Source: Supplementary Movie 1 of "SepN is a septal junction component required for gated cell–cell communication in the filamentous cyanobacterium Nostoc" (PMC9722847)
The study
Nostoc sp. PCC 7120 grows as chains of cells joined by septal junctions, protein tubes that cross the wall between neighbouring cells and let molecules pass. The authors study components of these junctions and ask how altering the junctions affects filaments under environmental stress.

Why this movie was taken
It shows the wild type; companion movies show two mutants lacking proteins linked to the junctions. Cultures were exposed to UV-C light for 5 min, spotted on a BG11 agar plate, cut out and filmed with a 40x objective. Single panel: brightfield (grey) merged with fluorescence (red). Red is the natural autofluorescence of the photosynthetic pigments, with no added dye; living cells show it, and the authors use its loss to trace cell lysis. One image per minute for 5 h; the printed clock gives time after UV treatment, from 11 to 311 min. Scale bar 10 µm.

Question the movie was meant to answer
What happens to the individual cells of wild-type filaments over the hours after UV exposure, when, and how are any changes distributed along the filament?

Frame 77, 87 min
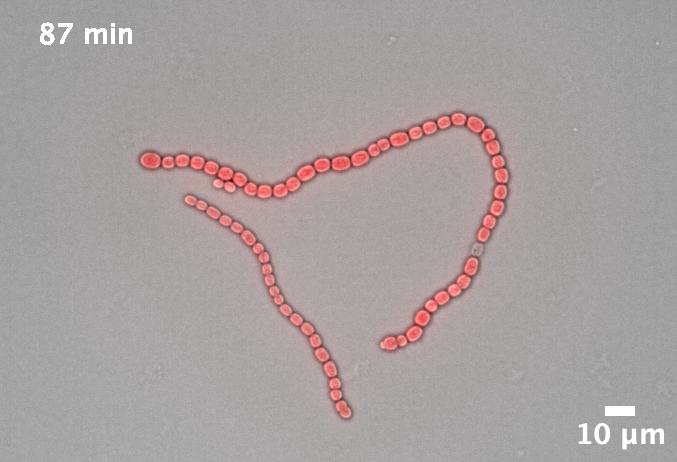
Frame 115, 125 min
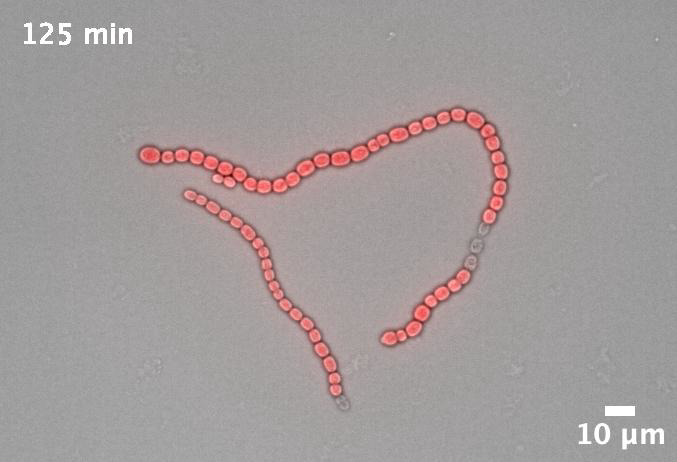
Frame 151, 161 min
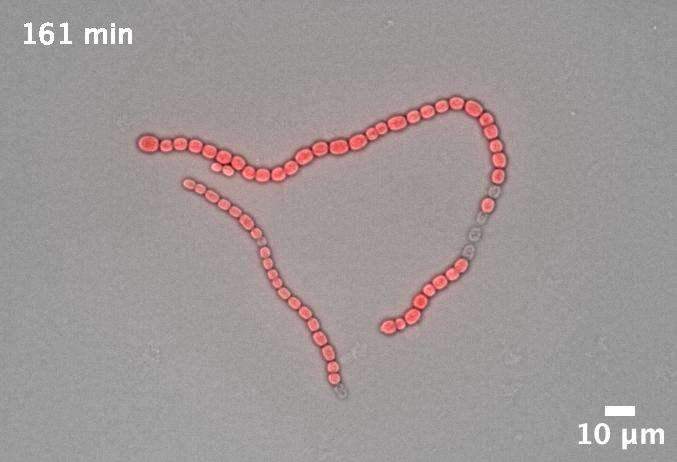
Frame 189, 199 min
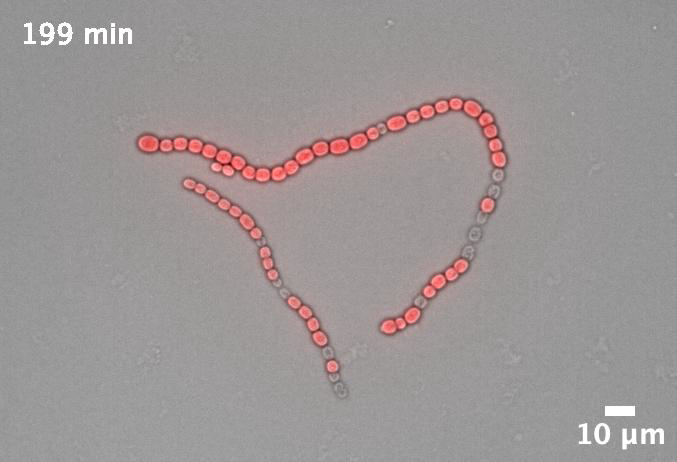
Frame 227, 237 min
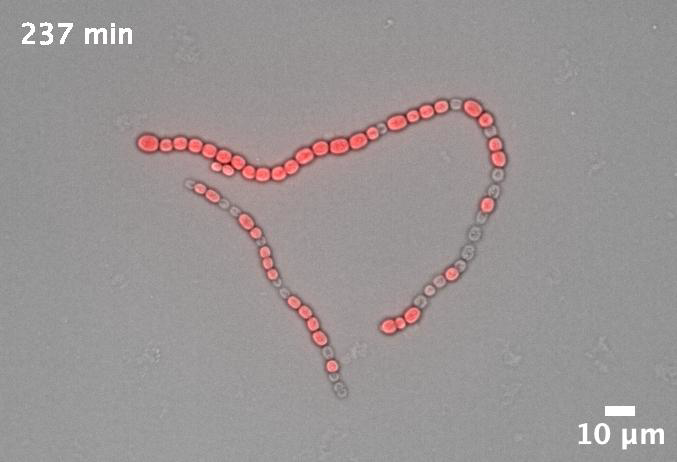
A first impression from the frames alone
Mortality is graded along the chain: dense early death, then sparse later death, then none. Seen at 311 min: cells 4-14 contain 9 ghosts and 2 survivors, cells 15-27 contain 5 ghosts and 8 survivors, and cells 28-41 contain none. Timing leans the same way. The dense zone starts dying at about 72 min, the middle zone only at about 193 min, and the ghost bordering the living stretch is the last in this chain (about 282-299 min). It is not a cell-by-cell wave, because order within zones is scrambled and cells 1-3 survive. Inference: sensitivity may vary smoothly along the chain (lineage age, repair capacity, genome copy number), or a slow long-range signal may raise risk. The all-living stretch may simply be late. The earlier notes treated far-end survival as a block; the graded timing is extra, but chosen after the fact in one filament.

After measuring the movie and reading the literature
Cell deaths concentrate around the first one
In one UV-treated wild-type cyanobacterial filament, 14 of 41 cells died within 5 hours, earliest and most densely around one spot and later further away, while 14 cells at the far end all stayed alive; the one other wild-type filament measured did not clearly repeat this.

After UV, some wild-type Nostoc cells abruptly lose their red pigment signal and become ghosts. I traced all 41 cells of the long filament and 22 positions in the short one after correcting drift. The reader's counts are exact: 0 of 3 dead in cells 1-3, 9 of 11 in 4-14, 5 of 13 in 15-27, 0 of 14 in 28-41. The first death is cell 10 at 73 min and the last is cell 27, beside the living stretch, at 291 min. Bleaching is excluded because survivors brighten.

What counts against a gradient comes first. Position correlates with death time over the whole filament (p=0.0025), but without the living block p=0.59, and a circular-shift test gives p=0.12. The border between dying and living regions is beyond chance (p=0.0013); the split into dense and sparse zones is not (p=0.35). The second wild-type filament shows no all-cell trend (p=0.23) and no hotspot at its first death.

What remains is two-sided. A hotspot fits better than a line (AIC 50.4 against 58.2), and among the 14 dead cells death comes later with distance from cell 10, p=0.012 even when every permutation picks its own first death. The right arm is clear (9 cells, rho 0.88), the left is not (6 cells, p=0.16). Dropping the adjacent cells weakens it to p=0.11. So order is less scrambled than the reader thought, but survivors 7 and 12 interrupt it.

The other two movies are mutants with poorly gated junctions. Four of five chains show timing trends there, with neighbours lysing nearly together. The same measure finds no significant neighbour synchrony in wild type, with only 6 and 7 pairs. That is the paper's own contrast.

I favour patchy susceptibility with separate deaths inside the patch (about 50%); its cause is untested. Cell size and initial pigment do not explain it. Uneven UV dose is possible, since cells were irradiated in a dish before spotting. Chance plus a living block is a serious rival (about 30%). A slow outward signal is not excluded (about 12%), but 84% of UV-treated wild-type cells had stopped communicating. A gradient across the field is unlikely: short-filament cells about 40 px from the living stretch die at about 220 min.

The paper counts living cells over time but does not analyse positions. Its other wild-type filament in Fig. 7a looks patchy by eye. The nearest paper, on UV ghost cells, reports no such pattern in the passages read. The authors' 54 movies could settle it.

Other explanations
1. Chance plus a living block, no graded timing (about 30%). For: trend vanishes without cells 28-41; densities inside 1-27 not beyond chance; circular shift p=0.12; short filament shows no all-cell trend. Against: outward order p=0.012 with re-picked centre.
2. Slow outward risk signal or leakage from the first lysed cells, partly blocked by closed junctions (about 12%). For: outward order in the long filament, same direction in the short (combined p=0.006; 0.064 and 0.031 when one or two neighbours are excluded); spreading lysis in open-junction mutants, for example sepN lower loop outward from 202 to 264 min. Against: adjacent wild-type deaths are not synchronous beyond chance (50 vs 73 min, 6 pairs, p=0.14; short 57 vs 69 min, 7 pairs, p=0.24), though with few pairs; survivors 7 and 12 sit within the zone; 84% (of 37 cells) of UV-treated wild-type cells did not communicate.
3. Field, agar, focus or illumination gradient (about 5%). For: both filaments together correlate weakly with x (p=0.03) and y (p=0.02). Against: short-filament cells S1, S4, S5 lie 38-41 px from the living stretch and die at 218-224 min; survivors brighten.
4. The reader's smooth monotonic gradient (about 3%): worse than a hotspot (AIC 58.2 vs 50.4), and cells 1-3 all survive.

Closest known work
Nearest: PMC9722847 (source, opened): same movie and lysis; no analysis of death time against position. PMC8894136 (opened, passages): UV or salt makes individual Anabaena cells lyse into ghost cells in time-lapse; same event, no pattern along the chain in the passages read. PMC4382288 (opened, passages): HetR expression correlated over two to three cells, mainly by intercellular transfer; neighbours share state, but over a shorter range and not death. PMC7845620 (opened, passages): communicating and noncommunicating cells coexist in one filament; a possible source of patchiness, no UV death. PMC8064755 (not opened, abstract): clock output is coherent along filaments; not death. Source references 29 and 30 on UV lysis of individual cells were not found in the searches. Left as new: only the regional, two-sided distribution of death times in one wild-type filament.

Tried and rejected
Monotonic gradient (weaker than hotspot; p=0.59 without living block); zones inside the dying region (not beyond chance); dead-dead adjacency excess (none); cell area and initial redness (no effect in the long filament; none in the short either); early red change (long only); image x/y gradient (weak); duplicate or spliced frames (none); adjacent-cell synchrony in wild type (not significant, while the same measure finds it in mutants: fraD 14.6 vs 54.3 and 29.7 vs 65.3 min, sepN 2.2 vs 11.8 and 3.9 vs 21.2; the sepN thin chain is weak, 36.6 vs 45.3, and has no trend, p=0.087).

